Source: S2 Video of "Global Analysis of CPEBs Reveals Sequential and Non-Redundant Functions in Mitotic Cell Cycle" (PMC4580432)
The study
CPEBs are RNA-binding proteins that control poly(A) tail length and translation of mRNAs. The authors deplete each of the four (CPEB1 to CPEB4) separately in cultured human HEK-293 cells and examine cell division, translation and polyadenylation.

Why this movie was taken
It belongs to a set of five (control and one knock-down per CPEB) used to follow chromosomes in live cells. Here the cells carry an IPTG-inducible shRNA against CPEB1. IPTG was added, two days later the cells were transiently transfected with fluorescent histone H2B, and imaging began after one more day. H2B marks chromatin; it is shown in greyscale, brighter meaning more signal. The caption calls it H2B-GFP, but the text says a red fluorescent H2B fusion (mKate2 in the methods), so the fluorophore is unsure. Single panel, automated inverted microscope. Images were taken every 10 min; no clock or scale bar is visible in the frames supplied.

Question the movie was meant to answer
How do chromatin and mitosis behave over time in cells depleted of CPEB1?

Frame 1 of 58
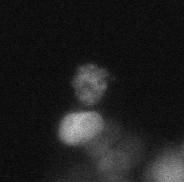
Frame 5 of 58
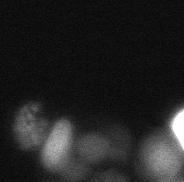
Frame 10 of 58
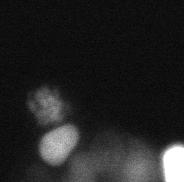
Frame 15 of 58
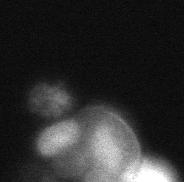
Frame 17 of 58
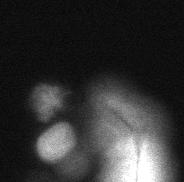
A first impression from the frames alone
One CPEB1-shRNA cell keeps clumped, unaligned chromatin throughout, without plate, anaphase, exit or death. Frames: the chromatin is patchy and ragged in the first frame and still clumped, with dark gaps, in the last, about 570 minutes later at 10 min per frame. No side-on plate, paired equal sets, lasting smooth nucleus or pyknotic collapse appears in the frames supplied. Established: mitotic cells usually align within about an hour, and cells held for many hours often slip out or die. Inference: the cell is held in an early mitotic state, stable enough to avoid both outcomes. It is one cell, its entry is not filmed, and a lobed or stressed nucleus is not excluded.

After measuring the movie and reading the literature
CPEB1-depleted cell stays stuck in early mitosis
One human cell expressing an shRNA against CPEB1 keeps clumped, unaligned chromatin for the whole nine-and-a-half-hour film without dividing or dying, but it is the very cell, and the very arrest, that the authors published.

What decides the stage of this cell, a lamin, tubulin or phospho-H3 marker, is not in the data, and no second CPEB1 chromatin movie exists. The claim is therefore limited to one cell.

That cell is as described. In 58 of 58 frames, 570 minutes, it carries clumped chromatin and neither forms a lasting plate, divides, smooths nor collapses; its brightness is the same in the first and last frames. Some frames are blurred, so a brief plate could be missed. In the control movie the same shape measures pick up condensation, plate and anaphase within about 50 minutes.

Some measurements were weaker than I first thought. Relative to brightness, its texture beats the smooth neighbour in 21 of 21 frames, but the neighbour is twice as bright. In absolute terms the excess is 1.24-fold and holds in 46 of 56 frames, and outline irregularity overlaps. The clumping is clear by eye in sharp frames; the numbers only support it modestly.

It is not new. Figure 2A shows this same cell: its 2 h 10 panel is movie frame 2 and its 11 h 30 panel is frame 58. The film begins two hours into the authors' clock. Figure 2B scores 36 of 50 CPEB1 cells as prophase to the end of a 400-minute axis, while controls finish in 60-140 minutes. The text says the same and adds a second shRNA set. Two supplementary figures that bear on this could not be opened.

The stability is also ordinary. Under a CENP-E inhibitor, 30% of RPE1 cells stay arrested through a ten-hour film with unaligned chromosomes, and kinesin-5-inhibited HeLa cells last about sixteen hours.

One detail is not mentioned by the authors. A chromatin dot sits off the main mass in 10 of 58 frames, and a second on the opposite side in 3. If these are chromosomes, the envelope has broken and the cell is in prometaphase, so it entered mitosis and failed at alignment. But the detector also fires 19 times around the neighbour, mostly on adjacent cells' glow, and the dots might be micronuclei or debris. The authors' control 'prophase' also looks like prometaphase, so this may be naming.

Cause and mechanism are untested here. A similar arrest in the CPEB4 movie shows that the appearance is not specific to CPEB1. Verdict: a real early mitotic hold, probable rather than proven, and already published.

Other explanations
1. True prophase, envelope intact (authors' label; scored by condensation and rounding). For: rounded clumped body in most frames, no dots in frames 1-17. Against: a dot outside the body in 10 frames, rearranging chromatin; the authors' control 'prophase' panel matches S1 frame 12, which already looks like open prometaphase. About 15-20%.
2. Stressed, lobed or dying interphase nucleus, the dots being micronuclei or fragments. For: detached clump, non-specific dots, modest absolute texture excess. Against: no net shrinkage or brightening, and the smooth neighbour in the same clump looks different. About 20%.
3. End-on metaphase or scattering after alignment. For: ring-like views in 34-36, compact body in 26-28. Against: clumped from frame 1 and in the figure's first two hours, at changing orientations. About 10%.
4. Arrest is real but due to detachment, H2B overexpression or light rather than CPEB1 directly. Not separable here; CPEB4 S5 shows a similar state, while control S1 divides. This concerns cause and overlaps with the above.
5. Focus, drift or repeated frames as the cause: rejected; blur explains only the smoother frames.

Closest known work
PMC4580432 (source, opened): same cell, same arrest, with numbers; only the stage name could differ. PMC3149067 (opened): under a CENP-E inhibitor 30% of RPE1 cells stayed arrested for a whole 10 h film with polar chromosomes, without exit; same stability, different cause. PMC3006339 (opened): arrest of many hours with competing slippage and death. PMC12832742 (opened): kinesin-5-inhibited HeLa 15.7 h before apoptosis. Left as new: at most the prometaphase label for this one cell. Reference 6 of the source, on CPEB1 in mitosis, did not appear in the searches and was not read.

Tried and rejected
Brightness-normalised texture as proof of condensation: inflated by the dimmer cell; absolute excess 1.24-fold, 46 of 56 frames. Texture across movies: control interphase scores as high as the clumped cell. Solidity against the neighbour: ranges overlap. Dot detector: not specific, 19 hits round the neighbour; hits at neighbouring cells in 29, 30, 44, 46, 50, 58 not counted. Repeated or spliced frames: none; one large shift at 38-39. S7 as a replicate: no chromatin marker. Supplement images: could not be opened.

